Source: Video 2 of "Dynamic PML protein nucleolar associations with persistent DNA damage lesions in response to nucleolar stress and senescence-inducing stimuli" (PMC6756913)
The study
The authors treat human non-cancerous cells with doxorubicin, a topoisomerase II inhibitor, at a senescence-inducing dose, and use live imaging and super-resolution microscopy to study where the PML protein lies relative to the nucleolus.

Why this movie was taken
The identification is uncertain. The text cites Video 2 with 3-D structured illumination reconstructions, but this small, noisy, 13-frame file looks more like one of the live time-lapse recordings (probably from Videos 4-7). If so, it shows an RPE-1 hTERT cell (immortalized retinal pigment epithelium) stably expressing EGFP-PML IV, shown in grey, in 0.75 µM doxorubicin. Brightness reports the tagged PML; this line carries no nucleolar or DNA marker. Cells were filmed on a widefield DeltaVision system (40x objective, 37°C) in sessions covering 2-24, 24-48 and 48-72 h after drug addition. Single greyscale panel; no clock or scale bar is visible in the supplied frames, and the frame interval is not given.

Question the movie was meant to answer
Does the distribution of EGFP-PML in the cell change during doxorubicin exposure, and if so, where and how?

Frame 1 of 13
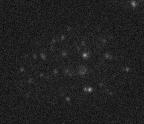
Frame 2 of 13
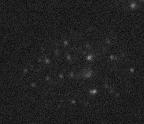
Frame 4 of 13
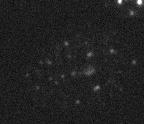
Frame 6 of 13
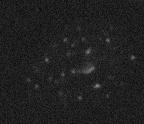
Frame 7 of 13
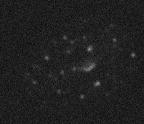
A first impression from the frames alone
A diffuse PML patch becomes a bright one-sided cap while other PML bodies do not brighten. Seen: a dim, filled patch gains a stronger edge by frames 4-5, becomes a crescent by 6-7 and ends as the brightest extended structure. My earlier notes put its total signal at three times the start or more, with the brightest body roughly level. Known from other work: doxorubicin can make PML gather at nucleolar caps. Inference: PML is recruited locally to one face of a rounded object, probably a nucleolus, starting from a diffuse pool and not from a compact body that spreads.

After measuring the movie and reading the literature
Published PML cap formation at the nucleolus
In one drug-treated cell, a faint patch of tagged PML protein grows over about an hour into a bright one-sided crescent while other PML spots change far less, which is the cap formation on the nucleolus that the paper itself reports, apparently with this same cell.

Untested first: this movie has no nucleolar marker, one plane and no untreated partner, so the nucleolus, the volume-integrated signal and the drug as cause cannot be checked in this cell.

PML normally sits in small round nuclear bodies. After doxorubicin, which blocks ribosomal RNA synthesis and damages DNA, some PML gathers on the nucleolus. The first reader saw a dim patch become a one-sided bright cap while other bodies did not brighten. That is essentially right, and the authors report it.

In this one cell the frames are distinct and the background flat. The patch's summed signal rises from about 2300 to 9700 units against noise near 100, or 3.2 times between the first and last three frames. With a wider aperture and 18 mask settings it is 2.3 to 2.7 times, always rising. Of four bodies or pairs followed singly, two dimmed (0.84, 0.73), one was level (1.04) and one brightened modestly (1.23). So the contrast holds, but not for every body. Aligned averages show a filled patch, then an edge, then a crescent.

Cap growth appears in 3 of 5 other movies opened: Video 4 by 2.3 times and Video 7 by 2.1 times, and Video 3 on one face of a nucleolus marked by B23, with the opposite face not rising. Video 3 was filmed after washout. The other two start later in the sequence.

The best explanation is formation of a PML cap, a bowl in three dimensions, on one pole of a nucleolus. Rotation of an existing bowl may add to the shape change, but does not readily explain the steady rise in integrated signal. A compact body merges beside the cap in Video 4, and Cap#3 in the paper starts from a row of spots, so a purely diffuse source is not a general rule.

The paper describes caps as 'accumulations of otherwise diffuse PML at the nucleolar periphery'. Figure 4A shows what looks like this cell as Cap#2, starting 9.5 h after doxorubicin at 5-minute steps. The match is visual, and it suggests the file labelled Video 2 is a cap time-lapse. A 2024 paper from the same line of work restates the finding.

What remains is a signal budget. Total nuclear signal is about constant in 3 of 3 PML-only movies (0.95 to 1.02), but bodies lose signal in only 1 of 3 and haze loss is weak or unreliable. Redistribution is therefore a lead, not a result. This is a sound observation of a published event, with little new interest.

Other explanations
(1) A bowl already present rotates or comes into focus: about 5%. For: single plane, and a filled disc becoming a crescent could partly be viewing angle. Against: integrated signal, not only the peak, rises steadily, 4 tracked bodies change only 0.73-1.23x in mixed directions, and the authors classed caps like this as newly formed. A z-stack would be the decisive test and cannot be run here. (2) Display, gain or bleaching artefact: <1%; flat background and whole-nucleus signal 0.97x. (3) Fusion or spreading of compact bodies as main source: about 5%. For: summed bodies fall in the main cell, a merge in Video 4, and Cap#3 in Figure 4A starting from a row of spots. Against: the patch is wide at frame 1, neither the brightest body nor the pair enters it, and summed bodies are level in Videos 4 and 7 (0.96-0.98 and 0.99-1.00). (4) Cap away from any nucleolus: about 2%. Against: the B23, PAF49 and TOTO-3 images place such caps on nucleoli.

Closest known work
PMC6756913 (opened; the source paper): same cell line, tagged protein, drug and event, very probably this very cell as Cap#2. What is left over is only an integrated-intensity measurement. PMC11466457 (opened by keyword; eLife 2024): restates that PNAs start with diffuse PML accumulating around the nucleolar cap to form a bowl, and adds rDNA damage as trigger; in the passages read there is no single-cap intensity time course. PMC2667484 (PRIMA-1MET moving PML to the nucleolus) was seen only as an abstract, not opened.

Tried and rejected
Main file as a copy of Video 4: rejected (mean pixel difference about 15). Repeated frames, saturation, background drift and gain change: do not explain the rise. No body brightens: rejected as worded, 1 of 4 tracked rose 1.23x. Compact bodies as general donors: rejected, seen in 1 of 3 movies. Haze as measured donor: not established; falls in direction in 3 of 3 but is weak or unreliable. An early crude Video 4 test showed no fall outside the cap. In the B23 movie the side measure is noisy: cap-side green drops to 25 in frame 25, when the body has moved out of the measuring band.

